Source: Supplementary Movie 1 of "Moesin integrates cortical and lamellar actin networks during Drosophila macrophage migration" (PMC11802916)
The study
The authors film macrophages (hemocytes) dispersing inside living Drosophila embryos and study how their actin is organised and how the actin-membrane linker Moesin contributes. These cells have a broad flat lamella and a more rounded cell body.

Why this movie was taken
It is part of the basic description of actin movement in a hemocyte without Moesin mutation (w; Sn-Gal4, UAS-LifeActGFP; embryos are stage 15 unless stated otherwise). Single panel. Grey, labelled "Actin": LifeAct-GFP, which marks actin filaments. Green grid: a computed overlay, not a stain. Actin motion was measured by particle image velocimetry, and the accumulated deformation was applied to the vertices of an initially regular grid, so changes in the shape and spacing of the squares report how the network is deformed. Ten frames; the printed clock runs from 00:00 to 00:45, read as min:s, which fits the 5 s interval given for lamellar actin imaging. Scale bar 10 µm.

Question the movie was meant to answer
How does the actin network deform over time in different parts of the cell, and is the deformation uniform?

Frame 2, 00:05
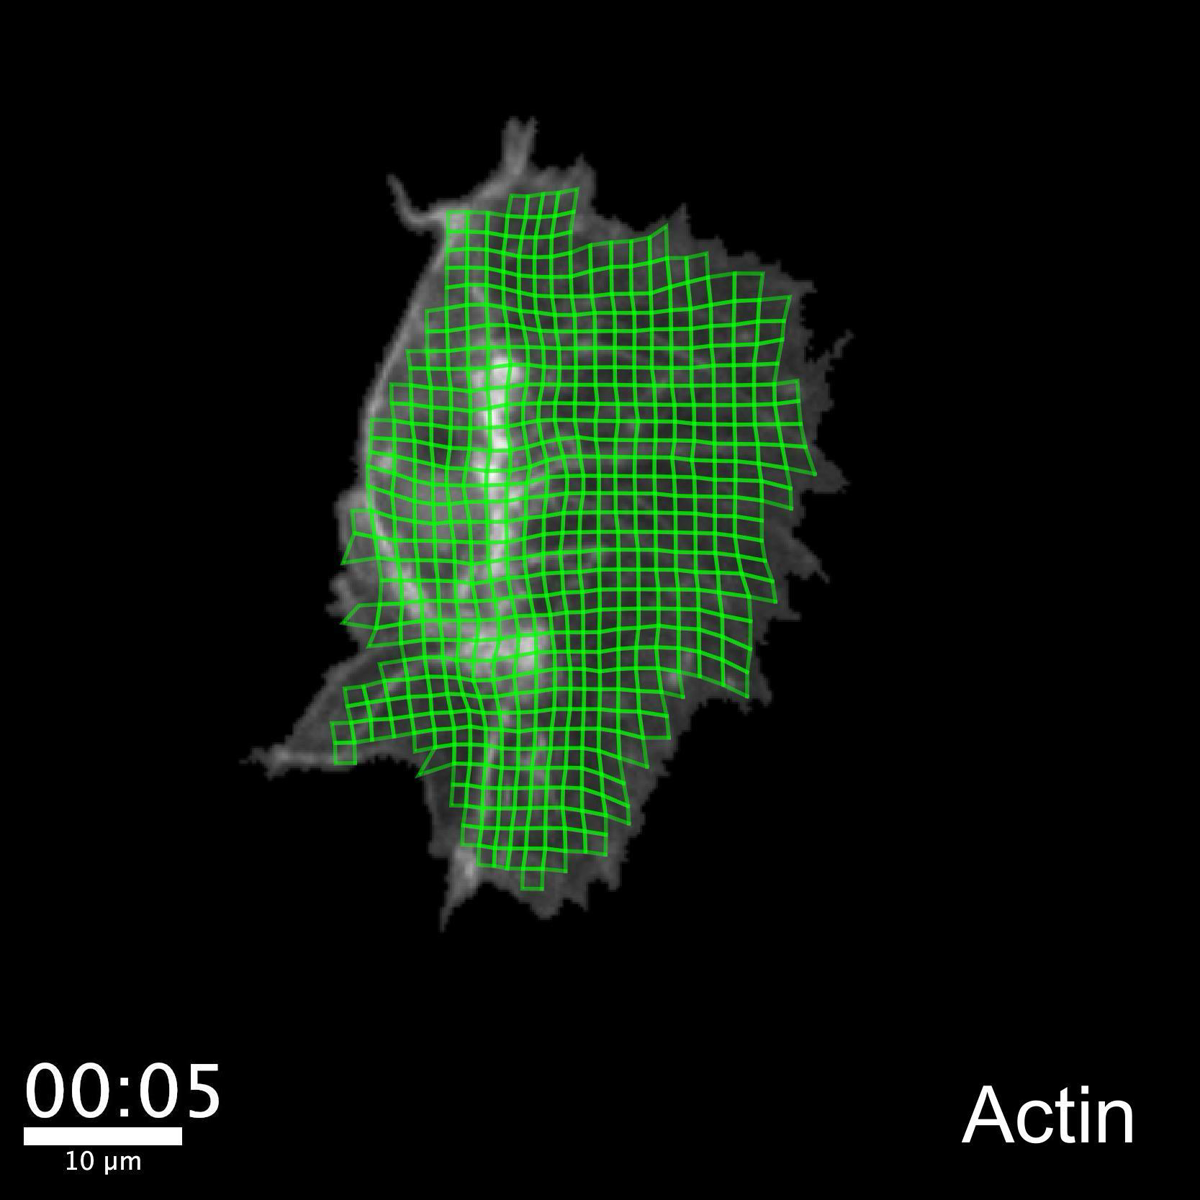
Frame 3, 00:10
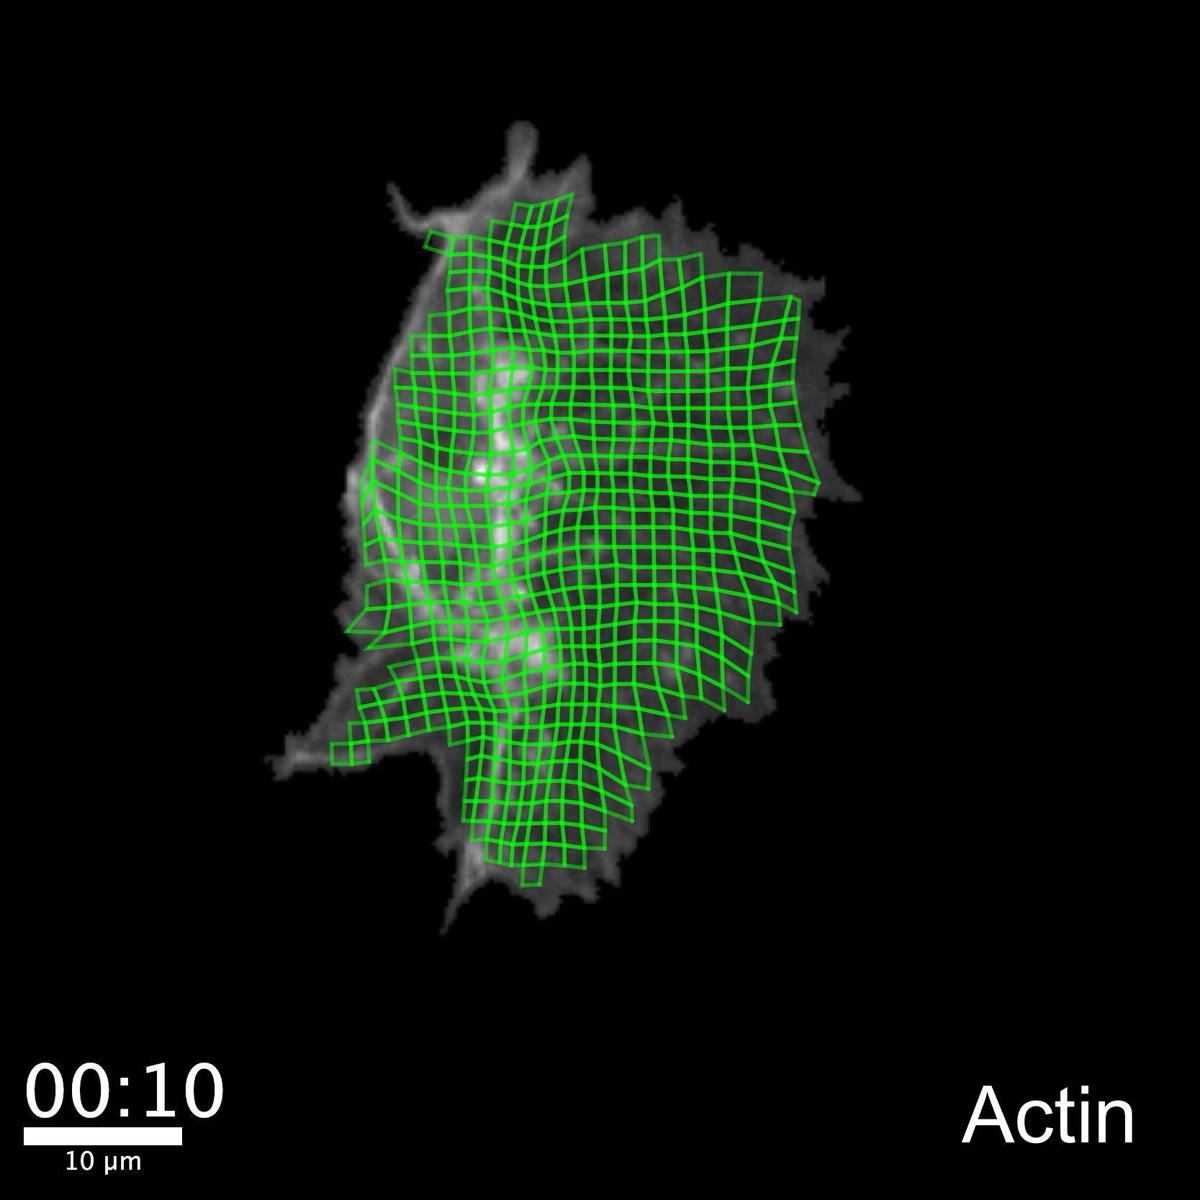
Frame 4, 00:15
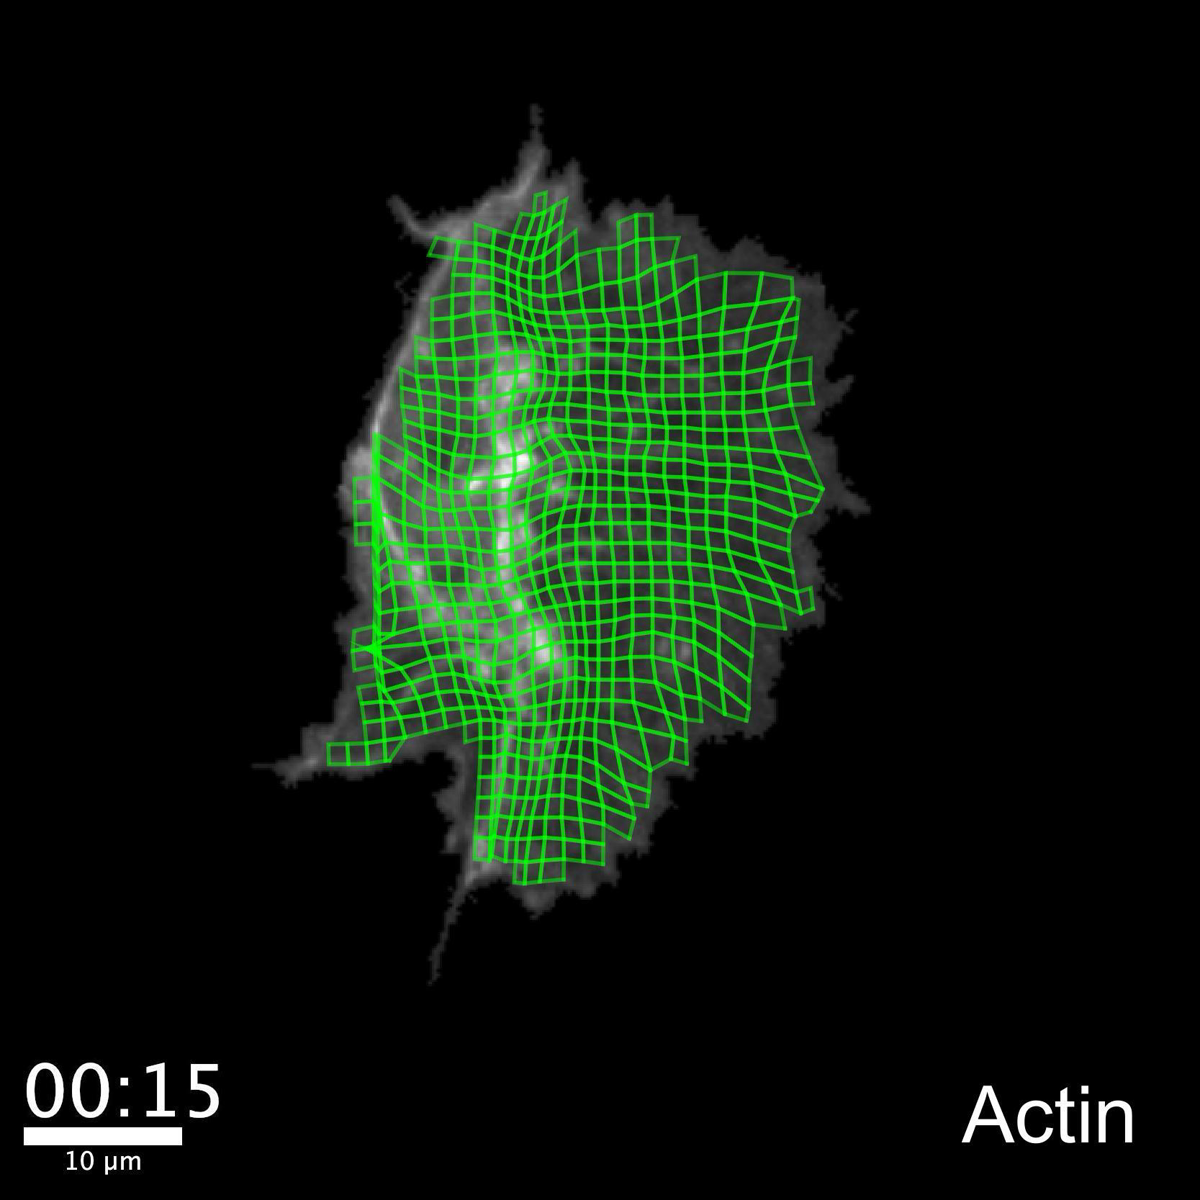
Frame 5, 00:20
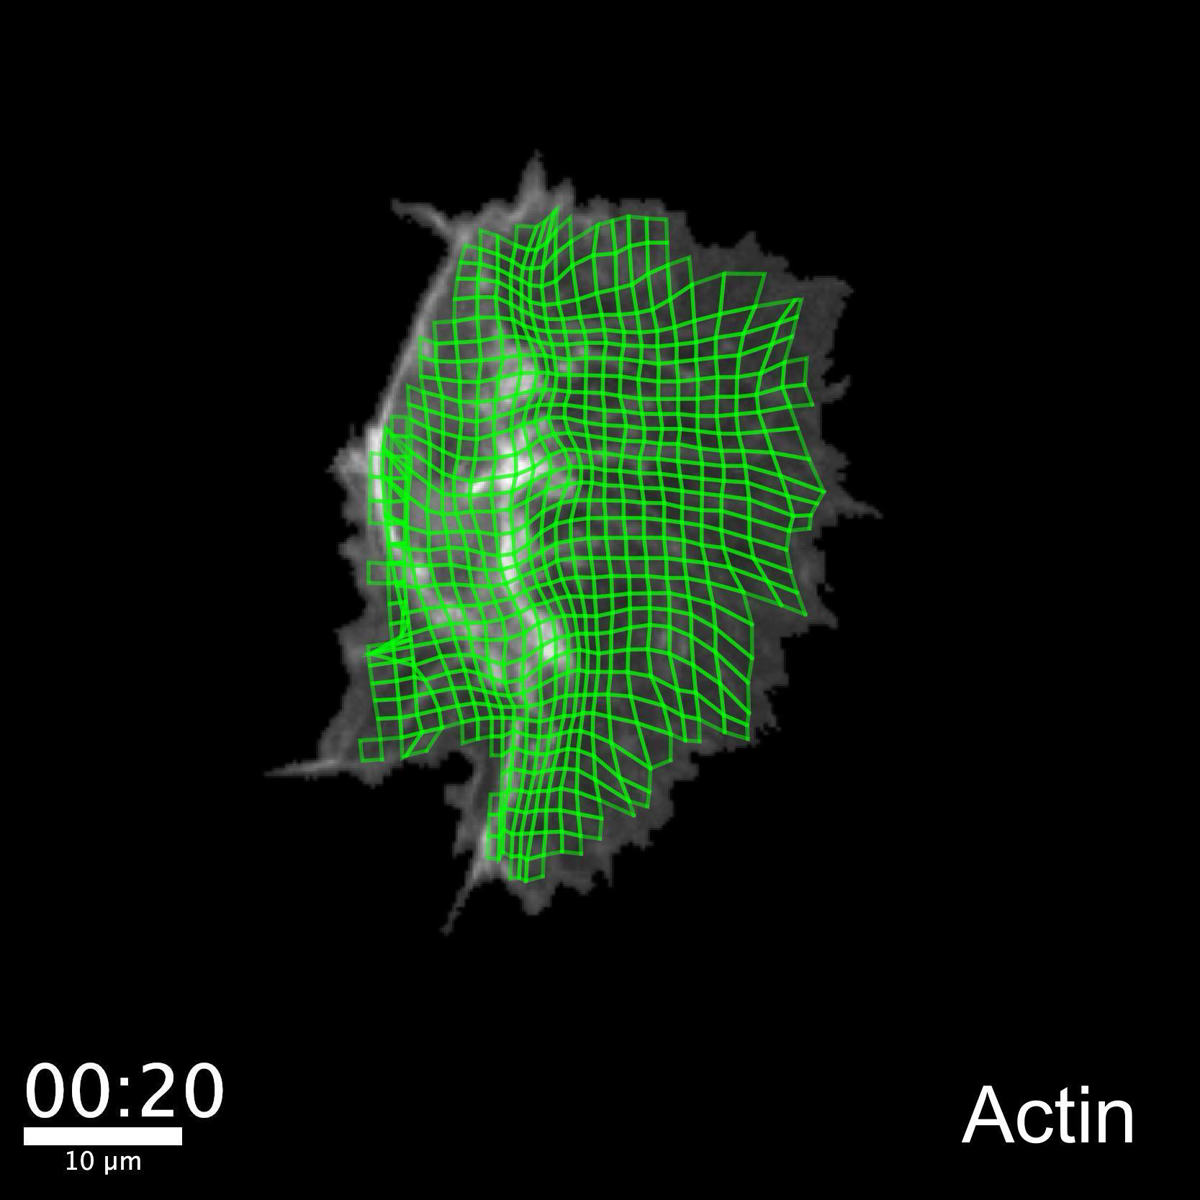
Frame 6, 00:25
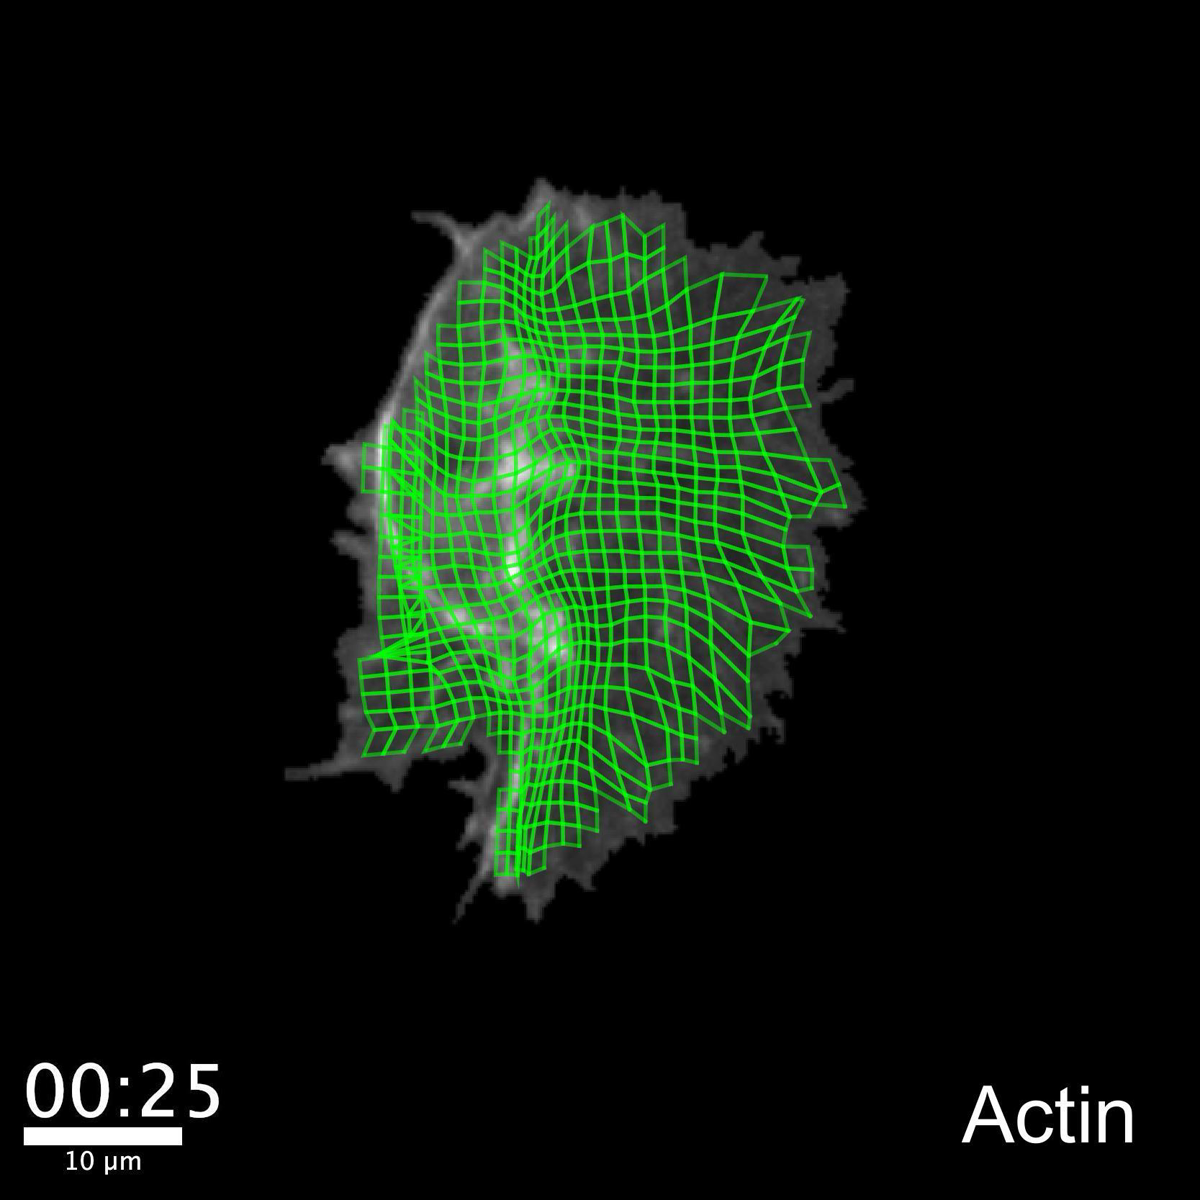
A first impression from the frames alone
Actin converges on a line that extends past the cell body to both poles, so the body itself may not be the cause. Seen: the narrowed grid columns form one nearly straight seam from pole to pole. Packing is most extreme (columns almost on one line from 00:30) at the lower end, where there is no obvious dense cell body to block flow. A thin LifeAct-bright strand runs from the band's lower patch toward that pole in the early frames and coincides roughly with the seam. Known: retrograde flow usually ends at a zone of contraction or disassembly near the cell body. Inference: the sink may be a cable-like contractile or disassembly line spanning the cell, with the cell body attached to one side of it. Alternatives are membrane folding or network leaving the focal plane along a ridge, and accumulated tracking error in a narrow region.

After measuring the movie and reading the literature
Actin network compresses beyond the macrophage's cell body
In one crawling fly macrophage the moving actin sheet is compressed not only against the rounded cell body but also in the narrow flat end below it, where the rear of the network moves forward into a front that hardly moves; what drives this was not tested.

The cause of the convergence is untested: no myosin, membrane, z-stack or laser data exist for this cell. The geometry can be checked, in one cell, with one other cell for comparison.

A hemocyte builds actin at its front, and the network flows back until it is compressed and dismantled. The paper places that compression next to the rounded body. The first reader noticed that it runs on past the body and asked whether the body is the cause.

The extension below the body is seen. Tracking 583 grid vertices, I found a narrowing window in every usable row, centred on a line straight to 0.9 µm over 40 µm. By 00:30 four columns in the lower end are at 0.44 of their starting width, against 0.51-0.61 beside the body. Shortening is about 10-20% per 5 s from the first interval. Three results limit this. In the lower end the front-most windows shrink just as much, so the strip compresses as a whole and no separate seam is resolved. Compression stalls after 00:35. And the outline narrows in only two of three rows, one of them rebounding at 00:45, while the third widens. The upper extension is doubtful because the body nearly reaches that pole, and the rear grid folds and becomes regular again.

How the flanks move is informative. Beside the upper body, lamella flows rearward (-2.3 µm/min) toward a slower rear (+1.4). In the lower end the rear moves forward (+4.5) into a front that hardly moves (+0.9), and the rear edge advances in all three rows. I read this as a front-rear boundary, closed by the body in one place and by the advancing rear margin in another. The motion is shown; the force is inferred. A contractile cable remains possible: my strand offset is inconclusive, and myosin strands occur in the lamella of a control cell.

In Movie 2, whose published map my PIV reproduces (r=0.78; shifted 0.19), 40% of sink signal lies over 5 µm from a hand-drawn body, but the 5 µm ring is densest per area. The distant sinks are not brighter in actin. They form shifting arms, so the straight seam was not repeated.

Figure 1a displays the feature and marks only the body boundary. Weaker ring compression in Moesin mutants fits a body contribution. Inward flow with rear retraction is known in keratocytes. This is a modest new case of a known kind; a fold or out-of-plane body is not excluded.

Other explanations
1. Contractile cable-like line spanning the cell (first reader), about 0.2, untested directly. For: straight seam; a strand near it; one control cell in Supp. Fig. 3a has Zip-GFP strands running from the body into the lamella. Against: flank speeds differ along the line; in Movie 2 far sinks are not on brighter actin (ratio 1.00, quartiles 0.84-1.24; rotation percentile 0.41, chance 0.5). That last test is on another cell, and the strand offset here is inconclusive.

2. Hidden body, membrane fold or network leaving focus along the strand, about 0.15. For: Movie 3 shows thick actin ridges running off the body. Against: little; the rear edge itself advances. Not excluded.

3. Tracking or smoothing error, about 0.1 for the lower end. PIV is smoothed with a 5 µm kernel (sigma 1 µm) and over 5 frames, in a strip of 7-14 µm. Against: steady from the first interval. My own PIV could not be run there because the grid covers the actin.

4. Body alone, about 0.05 for the lower end. For: ring densest in Movie 2; ring sink weaker in Moesin mutants (Fig. 2d).

Local disassembly can accompany any of these: lower-seam LifeAct fell 67 to 32 while lamella fell 48 to 42, but grid lines mask pixels and the sampled strip moves, so it is only suggestive; the upper seam did not fall (57 to 65).

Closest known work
Nearest: PMC11802916 (source, opened). Same cell and compression; it assigns the sink to the region around the body. Left as new: the lower end compresses as well (1 cell), and 40% of sink signal lies over 5 µm from the body in a second cell.
PMC3086868 (keratocytes, opened as passages). Same: boundary motion is polymerisation minus inward flow, flow exceeding polymerisation at the rear all along the edge. Differs: cell type, and no compression map along a seam in the passages read.
PMC4398973 (contact inhibition in hemocytes, opened as passages). Same: flow reorients toward a linear lamellar actin fibre carrying myosin. Differs: needs cell contact; the fibre runs perpendicular to the leading edge.
Yolland et al. 2019, the group's earlier paper on sinks, was not found in the search and not opened; it may already show this.

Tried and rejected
Row-wise peak of green density picked the folded rear-left grid; replaced by vertex tracking. Automatic body segmentation in Movie 2 failed by eye; replaced by hand-set, interpolated ellipses. That far sinks lie on actin bundles looked right by eye but failed the intensity and rotation tests. Strand-seam offset measured but inconclusive. Areas printed in a check use a wrong scale (16.6 px/µm; the bar is 158 px) and were not used. My PIV was not run on Movie 11 or on the grid-covered main movie.

